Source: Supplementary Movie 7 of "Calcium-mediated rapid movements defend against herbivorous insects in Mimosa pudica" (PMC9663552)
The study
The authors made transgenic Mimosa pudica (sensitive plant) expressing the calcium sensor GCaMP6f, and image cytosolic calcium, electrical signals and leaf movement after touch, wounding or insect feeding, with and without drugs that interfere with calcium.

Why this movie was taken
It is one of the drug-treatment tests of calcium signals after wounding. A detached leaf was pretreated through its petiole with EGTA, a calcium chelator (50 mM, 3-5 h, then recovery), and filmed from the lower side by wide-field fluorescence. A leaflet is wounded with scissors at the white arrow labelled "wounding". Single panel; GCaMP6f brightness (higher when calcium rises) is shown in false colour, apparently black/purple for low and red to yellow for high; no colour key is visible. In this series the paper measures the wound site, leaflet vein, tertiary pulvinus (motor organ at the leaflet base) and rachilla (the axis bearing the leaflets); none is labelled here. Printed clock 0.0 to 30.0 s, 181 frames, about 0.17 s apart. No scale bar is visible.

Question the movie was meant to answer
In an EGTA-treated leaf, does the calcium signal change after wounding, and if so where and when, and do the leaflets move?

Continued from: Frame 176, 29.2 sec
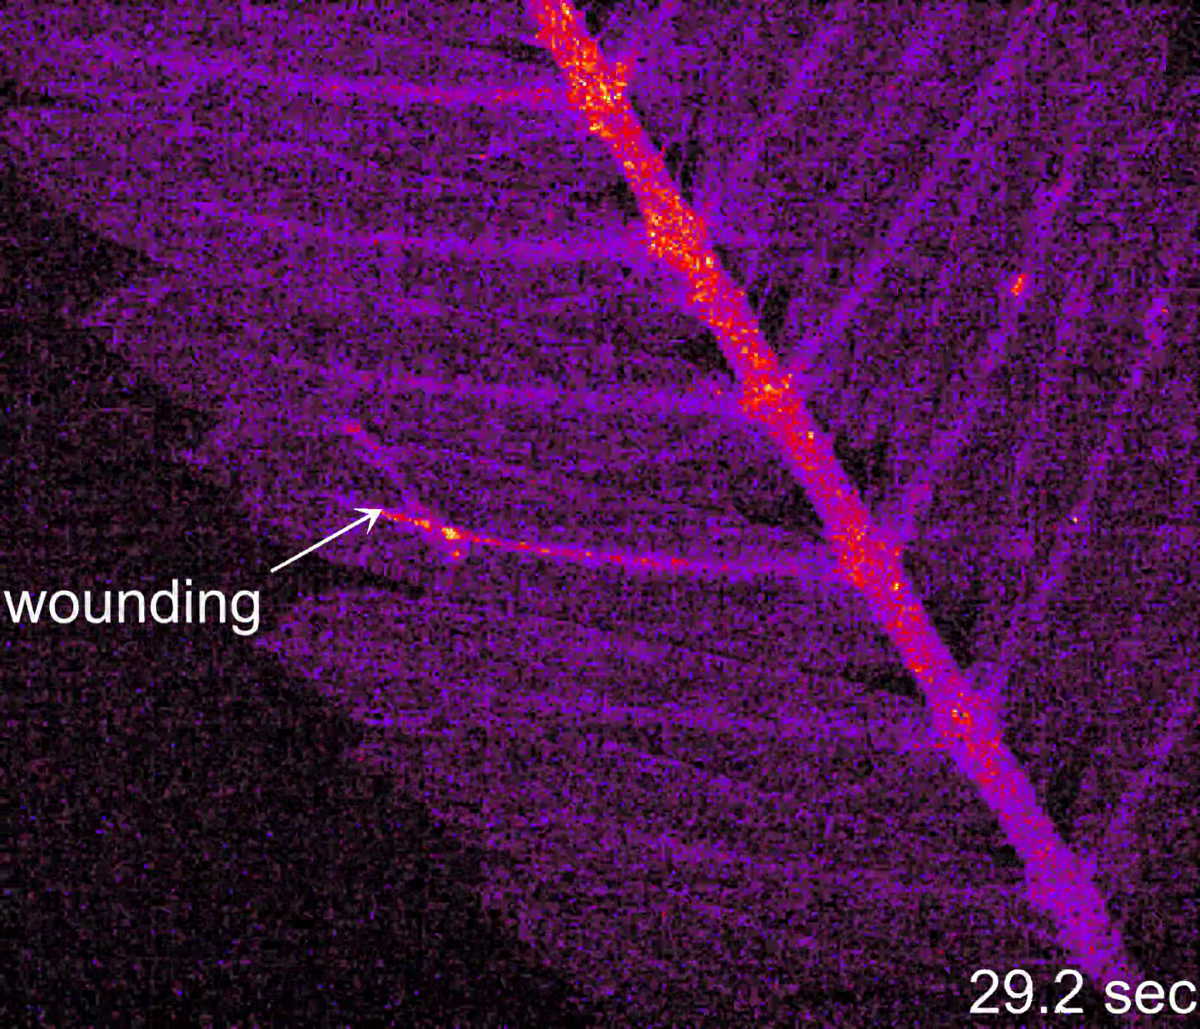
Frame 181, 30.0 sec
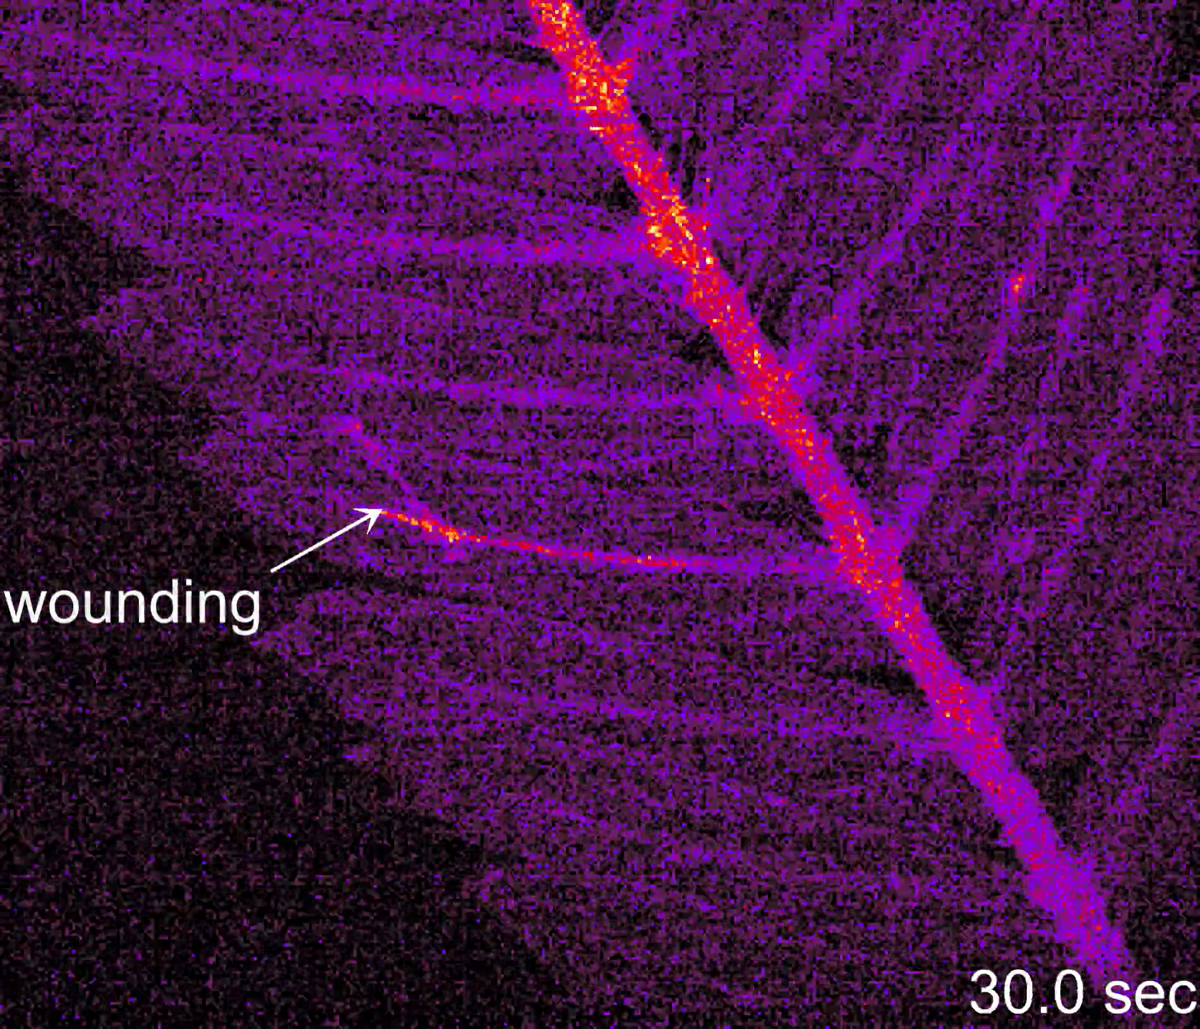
The leaf ends the movie in the same state: the marked leaflet's vein keeps its calcium raised, and nothing beyond it clearly responds. Over these last 0.8 s GCaMP6f stays highest where the cut edge meets the vein. The thin line toward the base is nearly continuous but still fades before the insertion, and its small changes in reach, like those of the cut edge and spur, are no larger than flicker. The rachilla shows at most a rise of a few percent at the marked insertion, uncut veins stay at baseline, and leaflets on both flanks remain spread.

In this EGTA-treated leaf, then, calcium does rise after the cut: faintly at the wound by about 10 s, clearly from about 13 s, and along one vein from about 15 s. It is not clearly seen to enter the rachilla, and no leaflet moves. The paper's untreated leaf (Supplementary Movie 5) sent a comparable vein signal on into the rachilla and folded about 17 s after its cut. The likely reading is that scarce wall calcium lets vein cells respond but not relay the signal strongly enough to make pulvinar motor cells lose turgor. The movie cannot exclude a milder wound or a response after 30 s.

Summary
In untreated Mimosa, wounding sends calcium and electrical signals along veins into the rachilla. Pulvinar motor cells then raise calcium, lose ions and water, and fold the leaflets. EGTA chelates cell-wall calcium and should weaken the influx that sustains this relay.

This EGTA-treated leaf rested until about 2 s. The scissors, visible only as shade, then probably pushed and tugged it until about 5 s: whole-leaf displacement and blur, strongest at 4.8 s, fit handling rather than pulvinar bending. From about 5.5 s a line absent before runs from the marked leaflet's margin toward its midvein, so the cut was probably made between 3 and 5 s. GCaMP6f rose faintly along this cut edge and where it meets the vein by about 10 s, and clearly there from about 13 s. From about 15 s the vein brightened on both sides of the cut. The line toward the base kept strengthening to 30 s but faded before the insertion. The rachilla showed no clear rise, and no leaflet folded.

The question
Yes, calcium changes, but weakly and within one leaflet. It rises at the cut by about 10 s (clear at 13.8 s), then along the same leaflet's vein from about 15 s, and is strongest and most continuous near the end (30.0 s). The last stretch of vein, the other veins and the blades stay at baseline. The rachilla at the marked insertion is at most a few percent brighter, near the limit of detection. None of the leaflets folds; compare 0.0 with 30.0 s.

The paper's untreated leaf (Supplementary Movie 5) shows what is missing. Its wound site brightened within about a second of the scissors' release, its vein signal reached the rachilla about 16 s after the cut, and leaflets then folded. Here about 25 s pass without that step. The vein signal is therefore not unusually late; what fails is its transfer to the rachilla and pulvini. The paper's electrode movies agree: signals pass along the rachilla in an untreated leaf (Supplementary Movie 13) but not in an EGTA-treated one (Supplementary Movie 15). These are single leaves, at different magnifications and with different cuts.

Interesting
1. The vein signal starts about 10 s after handling ends, fills in over many seconds and does not recover by 30 s. Its inner stretches brighten almost together, without a trackable front. Residual influx, store release or wound chemicals carried in the vein could drive it; in Arabidopsis, bulk flow of amino acids can drive vein calcium waves (PMC9586480). The pattern is fairly certain, the cause is not. Longer filming, a glutamate sensor and store or channel inhibitors would help.

2. The signal fades before the leaflet's insertion. The relay may decay gradually, or the vein–pulvinus junction may need a stronger input. The fading is moderately certain, since deeper tissue could hide signal. Graded EGTA doses, with electrodes on both sides of the junction, would separate these.

3. Strong tugging produced no detectable calcium rise or folding, although a touched untreated leaf lit its nearest pulvini and began folding in under a second (Supplementary Movie 1). EGTA may suppress touch signalling too, but the untreated leaf of Supplementary Movie 5 also bore scissor handling without folding at once, so the stimulus may simply have been ineffective. The absence is fairly certain, apart from the blurred frames. Calibrated touch on mock- and EGTA-treated leaves, then calcium restoration, would test this.

